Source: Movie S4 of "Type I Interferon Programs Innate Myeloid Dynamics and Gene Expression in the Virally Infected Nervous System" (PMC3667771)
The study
The authors infect mice intracerebrally with the noncytopathic virus LCMV and combine gene-expression arrays with two-photon imaging of the living brain. They use OT-I mice, which cannot mount an LCMV-specific T cell response, so that innate responses can be studied alone.

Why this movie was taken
It tests the role of type I interferon (IFN-I) signalling. Both panels show anaesthetised, LCMV-infected OT-I CX3CR1-GFP+/− mice at day 15 post-infection, imaged through a thinned skull. Left ("WT"): normal IFN-I receptor. Right ("IFN-/-"): IFN-I receptor deficient. Green: GFP in CX3CR1-expressing myeloid cells (microglia, meningeal macrophages and circulating monocytes can all be labelled). Red: blood vessels, filled with intravenously injected quantum dots. Each panel is a 3D reconstruction shown as a maximal projection of a 50 µm deep z-stack; 1 min between time points, clock 0:00 to 0:52 (h:min). Scale bar 50 µm.

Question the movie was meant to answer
How do the shape and movement of GFP+ myeloid cells in the infected brain compare between mice with and without the IFN-I receptor?

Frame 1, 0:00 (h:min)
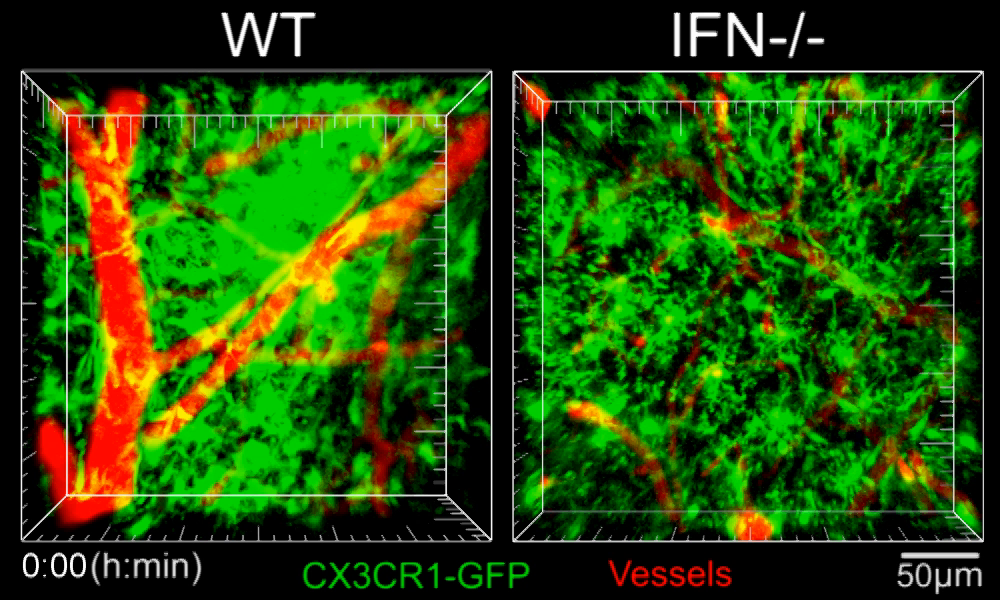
The system is the virus-infected surface of a living mouse brain, where CX3CR1-GFP marks innate myeloid cells: microglia in the tissue, macrophages in the meninges and around vessels, and monocytes arriving by blood. In healthy brain, microglia hold spaced territories and keep their cell bodies still while fine processes extend and retract over minutes to sample their surroundings. LCMV does not itself kill the cells it infects, and these OT-I mice cannot mount the T cell response that would clear it, so at day 15 virus has probably persisted and innate sensing is working alone. Type I interferon, acting through its receptor and STAT1/STAT2, is a strong candidate for driving myeloid activation; the comparison asks what changes without it.

With the receptor intact, myeloid cells crowd into nearly continuous GFP-positive sheets between the vessels, with few separable arbors, and elongated GFP-positive cells line the large vessel. Without it, GFP-positive cells form a finer mesh of small bodies and thin processes with dark gaps, closer to surveying microglia. The sheet could reflect enlarged, retracted or additional cells, though saturation and depth projection also merge neighbours. The wider vessels suggest the wild-type field may include more meninges. Movement cannot be judged yet.

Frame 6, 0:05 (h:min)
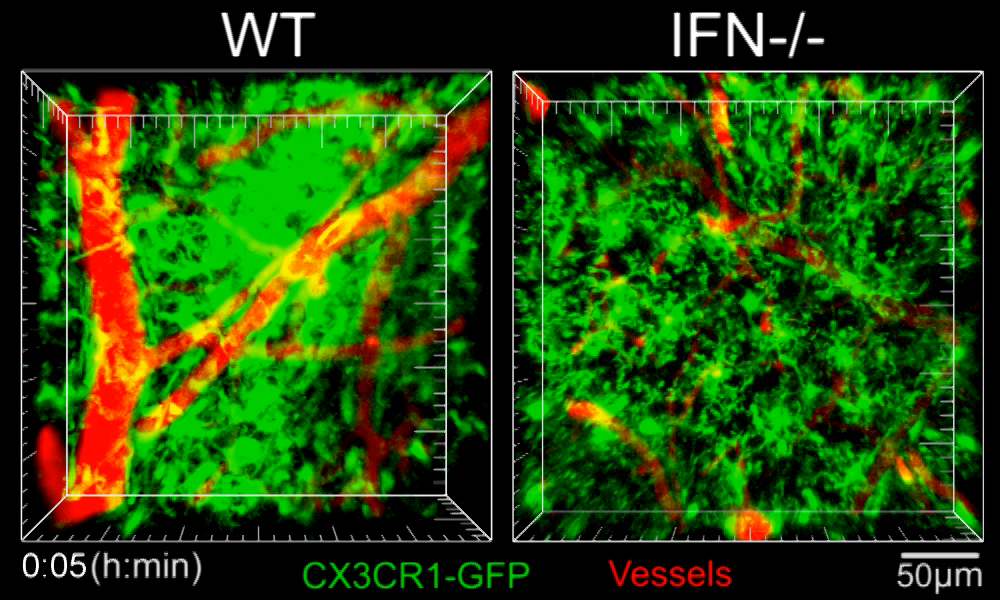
Over these five minutes both myeloid populations essentially hold their ground. With the receptor intact, the GFP-positive sheets between the vessels keep their outline and the same dark gaps, and the elongated cells along the large vessel stay in place. Without it, the larger GFP-positive bodies keep their positions within the fine mesh, and no process can be followed through a clear extension or retraction.

The difference between genotypes is therefore an established tissue state, probably built over days of infection, rather than something cells are assembling now. Stationary bodies fit resident microglia and macrophages better than a field of crawling monocytes, but movement inside the saturated wild-type sheet would be hidden. GFP signal over the large vessel rises briefly and falls back, so it is not evidence of cells arriving. The quantum dots stay within the vessels, with no obvious new leak in either brain. Five minutes is too short to compare motility.

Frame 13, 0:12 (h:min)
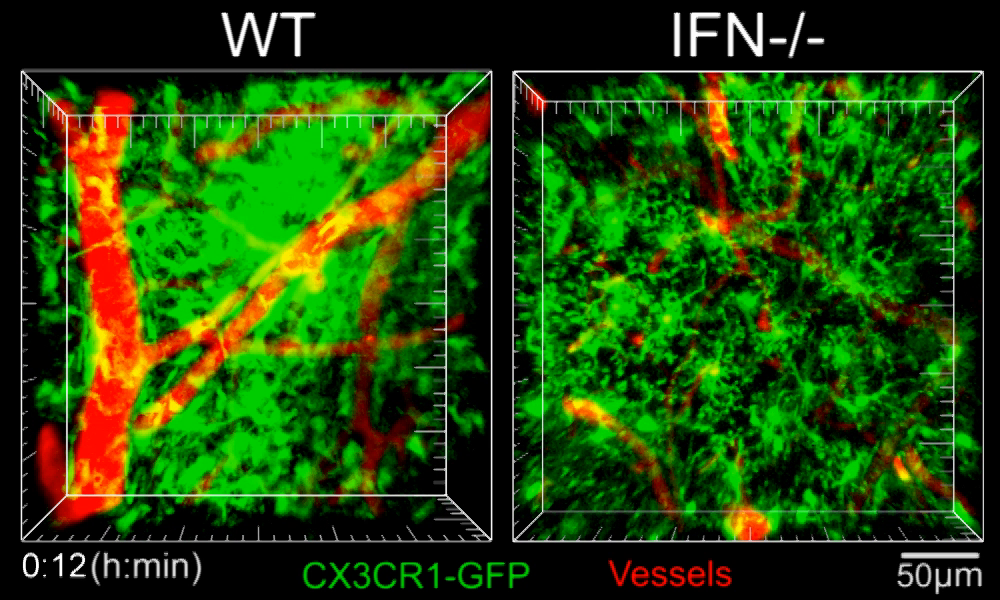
Both brains keep the same myeloid organisation, and the receptor-deficient side now shows it more clearly. Without the IFN-I receptor, several small GFP-positive bodies stand out with thin processes radiating into the dark gaps. This is the branched form expected of microglia that still divide the tissue into individual territories, and it strengthens the earlier reading of a surveying-like state. The arbors probably did not grow in seven minutes: the whole field, vessels included, changes slightly in clarity, so a small shift in imaging depth is the simpler explanation.

With the receptor intact, the continuous GFP-positive sheet and its dark gaps persist, and no cell visibly leaves it. Rounded GFP-positive patches overlie the branching vessel, but their contrast fluctuates without clear travel. They could be perivascular macrophages or adherent monocytes; crawling or extravasation is not shown.

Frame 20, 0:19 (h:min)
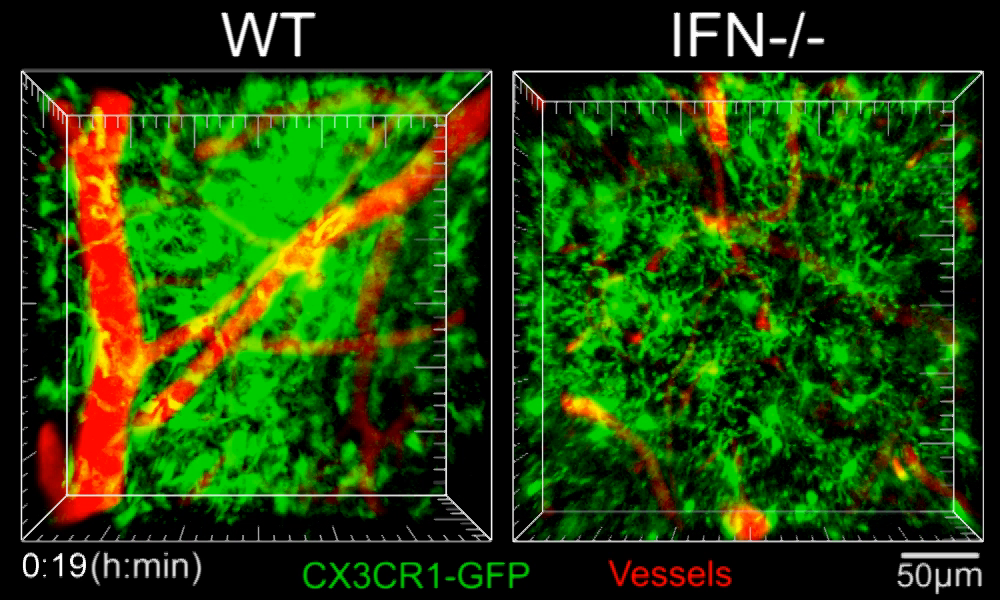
With the receptor intact, the tissue myeloid cells keep their arrangement, but two vessel-associated cells probably start to crawl. One small GFP-positive body shifts about 14 µm along the lower limb of the branching vessel between 0:16 and 0:19, until it merges with a stationary patch. A fainter one moves about 17 µm across the mouth of that branch from 0:13 to 0:18. Patrolling monocytes in kidney and mesenteric venules crawl at about 9 µm per minute (PMC5742122), so 4 to 5 µm per minute would be slow patrolling; a projection cannot show which side of the vessel wall they are on. The patch with the looped outline at the fork does not travel and is more likely a settled perivascular or meningeal macrophage. Beside it, a dark gap in the sheet deepens until about 0:16 and fills by 0:19, perhaps by local edge movement.

Without the receptor, the GFP-positive bodies stay put while the fine mesh changes more than the fine vessels do. That fits microglia remodelling their processes around anchored bodies, although a fading vessel shows that depth drift contributes. A motility difference between genotypes is still not shown.

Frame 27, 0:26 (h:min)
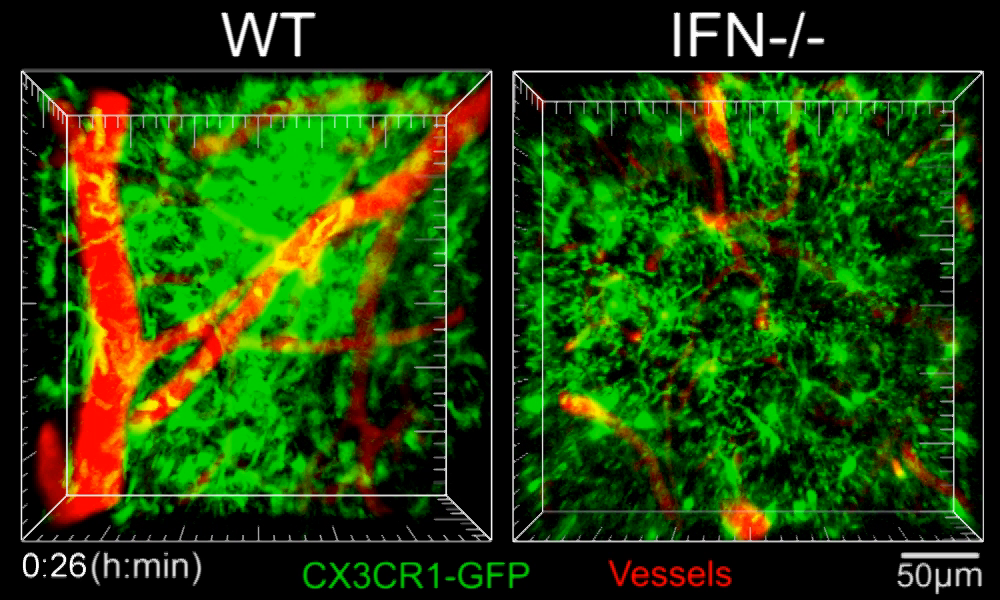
In the receptor-intact brain, myeloid cells now visibly crawl along the large vessel. A rounded GFP-positive cell about 6 to 7 µm across travels some 24 µm along it from 0:20 to 0:24, about 6 µm per minute, and a second follows the same way from 0:21 to 0:23 at about 8 µm per minute. Their size, speed and confinement to the vessel outline fit patrolling monocytes, although the projection cannot prove that they are inside the lumen. Blood cells in free flow would not be seen again a minute later. The sheet between the vessels stays put, as does the looped cell near the fork, so mobile vascular cells and settled macrophages are distinct populations here.

Without the receptor, branched GFP-positive cells stand out; one small body below the centre carries thin processes, and a long curved one lies nearby. Bodies and fine vessels hold their pattern while the mesh of processes changes, so ramified microglia are probably surveying, with some contribution from focus. Interferon signalling probably acts over days through gene expression, shaping the tissue state in which these minute-scale movements occur.

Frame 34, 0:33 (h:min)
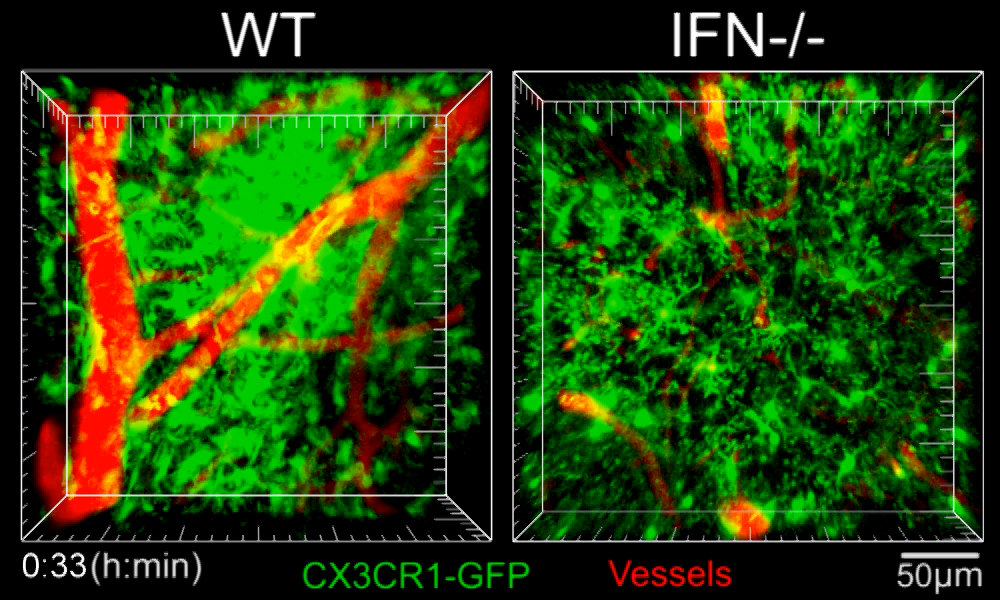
Vascular crawling continues with the receptor intact. A GFP-positive cell crosses the large vessel obliquely below the branch, covering about 34 µm from 0:27 to 0:33 at roughly 6 µm per minute, and another appears at 0:31 and moves along the vessel at a similar pace. Crossing as well as following the vessel is what a monocyte searching the endothelium would do, rather than a cell carried by flow. The patch at the vessel fork stays anchored while its looped outline softens, as a settled perivascular or meningeal macrophage might. The dense sheet persists, and its saturation hides process motility.

Without the receptor, the branched cell below the centre changes its fine processes, and the long curved one is no longer distinct, while larger bodies nearby hold their positions. The fine vessels keep their pattern over the same minutes, so a wholesale depth shift explains this poorly. Microglial processes move at about 1 to 3 µm per minute toward damage (PMC6513965); withdrawing some 40 µm in seven minutes would be unusually fast, so partial retraction, bending and a small focus change probably combine.

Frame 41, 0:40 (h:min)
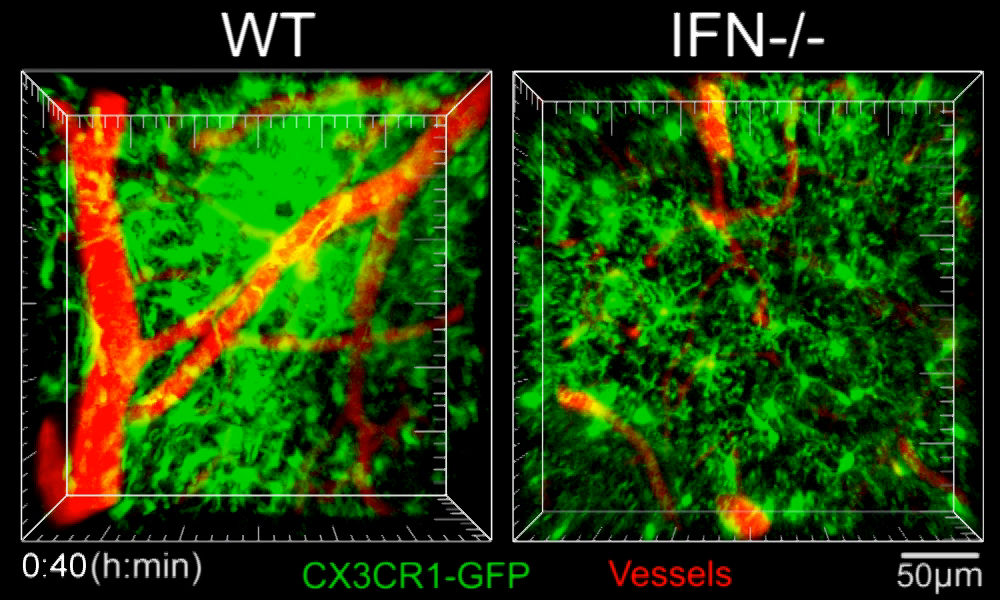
In the receptor-intact brain, one crawling cell reverses direction. The GFP-positive cell that appeared at 0:31 has covered about 29 µm along the large vessel by 0:35, then turns and moves about 17 µm back by 0:40, changing shape as it goes. Blood flow would not carry a cell both ways, so active patrolling by an adherent monocyte is the likeliest explanation. Meanwhile the anchored patch at the vessel fork keeps its place, and the dark gap beside it, faint at 0:33, widens to roughly 10 µm across by 0:40. A gap at this site had already deepened and filled before 0:19, so this looks like a recurring local change, either process or lamella movement or a shift of the sampled depth.

Without the receptor, GFP-positive bodies in the tissue remain in place and the branched cell below the centre shows radiating processes. The surrounding mesh does not return to its 0:26 pattern, which suggests continuing remodelling rather than the same arbor coming back into focus. From 0:39 a GFP-positive cell also begins to move along a capillary there, so vascular crawling may not need this receptor.

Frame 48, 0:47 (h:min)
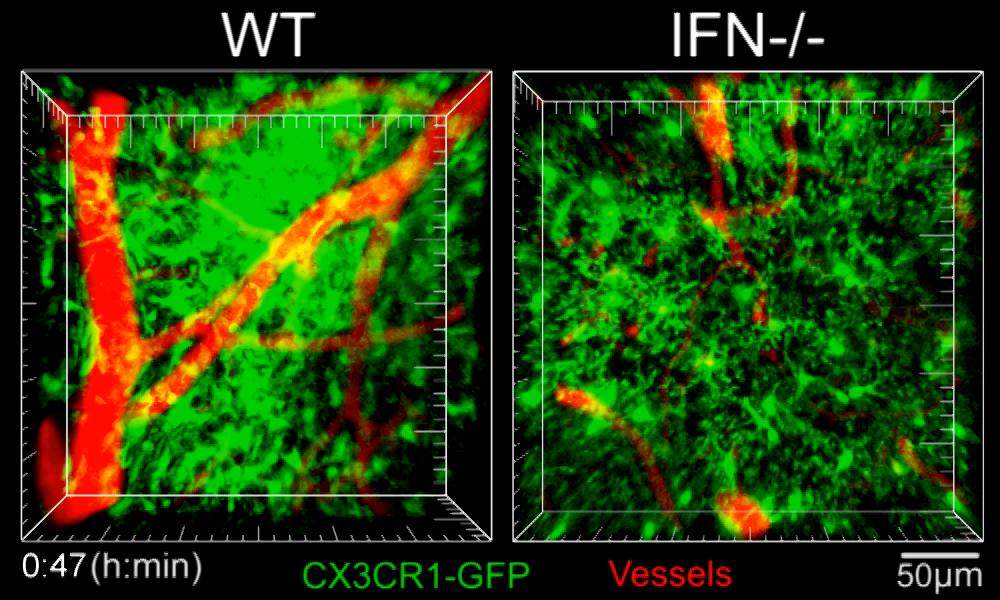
Myeloid cells crawl along vessels in both brains. With the receptor intact, the cell that had reversed continues back along the large vessel until about 0:43, then turns across it and reaches the mouth of the diagonal branch by 0:47, about 30 µm at roughly 4 µm per minute. Another rounded cell appears on the lower limb of that branch at 0:46. Without the receptor, a GFP-positive cell travels about 50 µm along a capillary at some 7 µm per minute, slows at its bend around 0:45 and begins to stretch away from it. Crawling by an adherent monocyte explains these tracks best, and it evidently does not require the interferon receptor.

The gap in the receptor-intact sheet remains open until about 0:44, then shrinks from about 12 to 8 µm across by 0:47. Its edges would be advancing at about half a micrometre per minute, slow enough for a settled cell extending a process or lamella; depth drift could contribute. In the receptor-deficient tissue, cell bodies hold position while fine processes change around a steady fine-vessel pattern, consistent with surveying microglia. One travelling cell there cannot establish whether crawling is as frequent as in the other brain.

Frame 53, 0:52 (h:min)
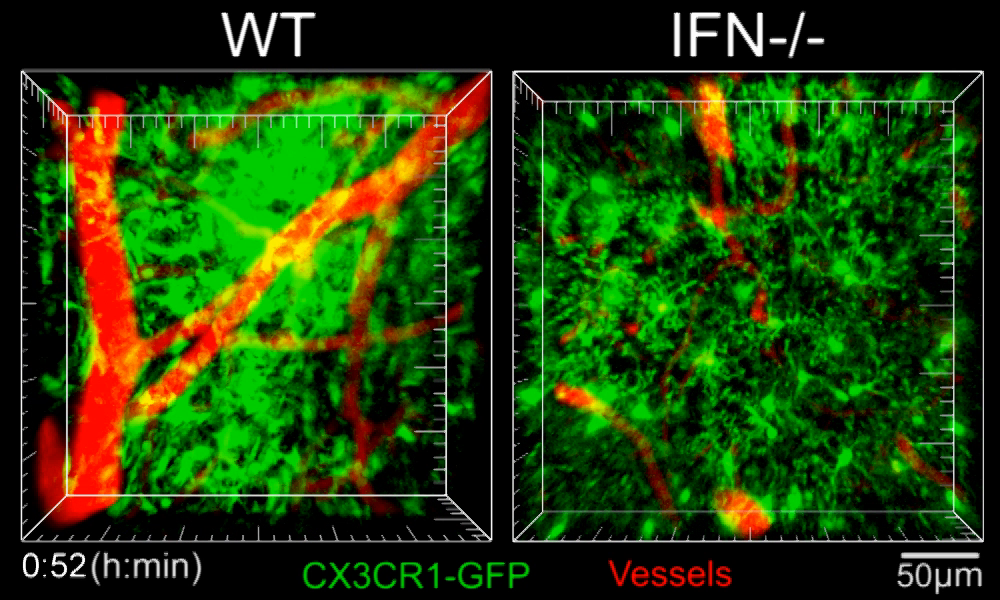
The tissue myeloid cells end the recording in the arrangement they began with, while cells at the vessels keep moving in both brains. With the receptor intact, the rounded cell on the diagonal vessel moves about 17 µm toward the fork from 0:46 to 0:48 and then slows. The sheet stays continuous and the patch at the fork remains anchored, but the gap beside it widens again to about 10 µm by 0:52. Repeated opening at one site suggests a local edge that moves back and forth, or a fixed obstacle sampled at changing depth.

Without the receptor, the cell that crawled along the capillary becomes a straight, rod-like body about 25 µm long and, by 0:51, lies clear of the capillary outline. It may be leaving the vessel, or following the deeper vessel that joined this capillary at 0:00 and whose dye signal has since faded. Ramified cells around it still hold separate positions, with fine processes rearranged.

Persistent interferon signalling probably promotes the dense, activated-looking state through gene expression over days, directly in myeloid cells or through other receptor-bearing cells. One field per genotype cannot prove this, and saturation leaves relative process motility unresolved.

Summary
In the LCMV-infected brain, with no virus-specific T cells, myeloid cells probably respond through innate sensing and interferon-driven gene expression built up over days. From 0:00 the tissue states already differed. With the receptor intact, GFP-positive cells formed nearly continuous sheets between the vessels, and elongated cells lined the large vessel. Without it, they formed a fine mesh of small bodies with radiating processes. Neither organisation was rebuilt by 0:52, but the brains were not still. With the receptor intact, rounded cells 6 to 8 µm across crawled along the vessels at about 4 to 8 µm per minute, clearest from 0:20, and one reversed at 0:35 and reached a branch mouth by 0:47. Without the receptor, one cell crawled about 54 µm along a capillary from 0:39 to 0:47. These tracks fit patrolling monocytes. A GFP-positive patch at the wild-type fork stayed anchored, as a settled macrophage would, while a gap beside it opened and narrowed repeatedly. Receptor-deficient processes rearranged over minutes around anchored bodies and a steadier fine-vessel pattern, which fits surveying microglia.

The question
The movie answers well for form and partly for movement. Receptor-bearing cells look denser, broader and merged, while receptor-deficient cells keep finer, more ramified forms; compare 0:00, 0:12, 0:26 and 0:52. Another movie of this study shows separate ramified cells in uninfected brain and merged ones at day 15 with the receptor intact, so losing the receptor leaves cells looking closer to uninfected. Cell bodies in the tissue stay put in both brains. Crawling along vessels is seen in both, more often with the receptor (0:20–0:48), but that field has about eight times more brightly dye-filled vessel, so frequency cannot be compared. Process motility cannot be ranked either, because GFP saturates in the wild-type sheet and depth drifts, most clearly in the receptor-deficient field before 0:20. With one field per genotype, a role for interferon signalling in the activated-looking form is supported, not proven.

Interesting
A wild-type cell crawls along the large vessel, reverses at 0:35 and turns into a branch mouth by 0:47. Changing direction fits active search by a patrolling monocyte rather than carriage by flow. Confidence is moderate to high for crawling, moderate for identity. Imaging every few seconds, with CCR2-RFP and a macrophage marker such as CD206, would identify it.

The receptor-deficient cell that crawls along a capillary stretches into a rod about 25 µm long that lies outside the capillary outline by 0:51. It may be extravasating, or entering a deeper vessel whose dye signal has faded. Confidence is low. A vessel-wall label and deeper stacks would decide, and repeated fields would show whether patrolling depends on the receptor.

The wild-type sheet has a gap beside the vessel fork that deepens by 0:16, fills by 0:19, reaches 10 to 12 µm at 0:40–0:43, narrows by 0:47 and reopens by 0:52. Settled cells may repeatedly retract and extend lamellae without migrating, perhaps around an unlabelled cell or vessel. Confidence is low; unsaturated, drift-corrected stacks with sparse labelling would show which cell moves.

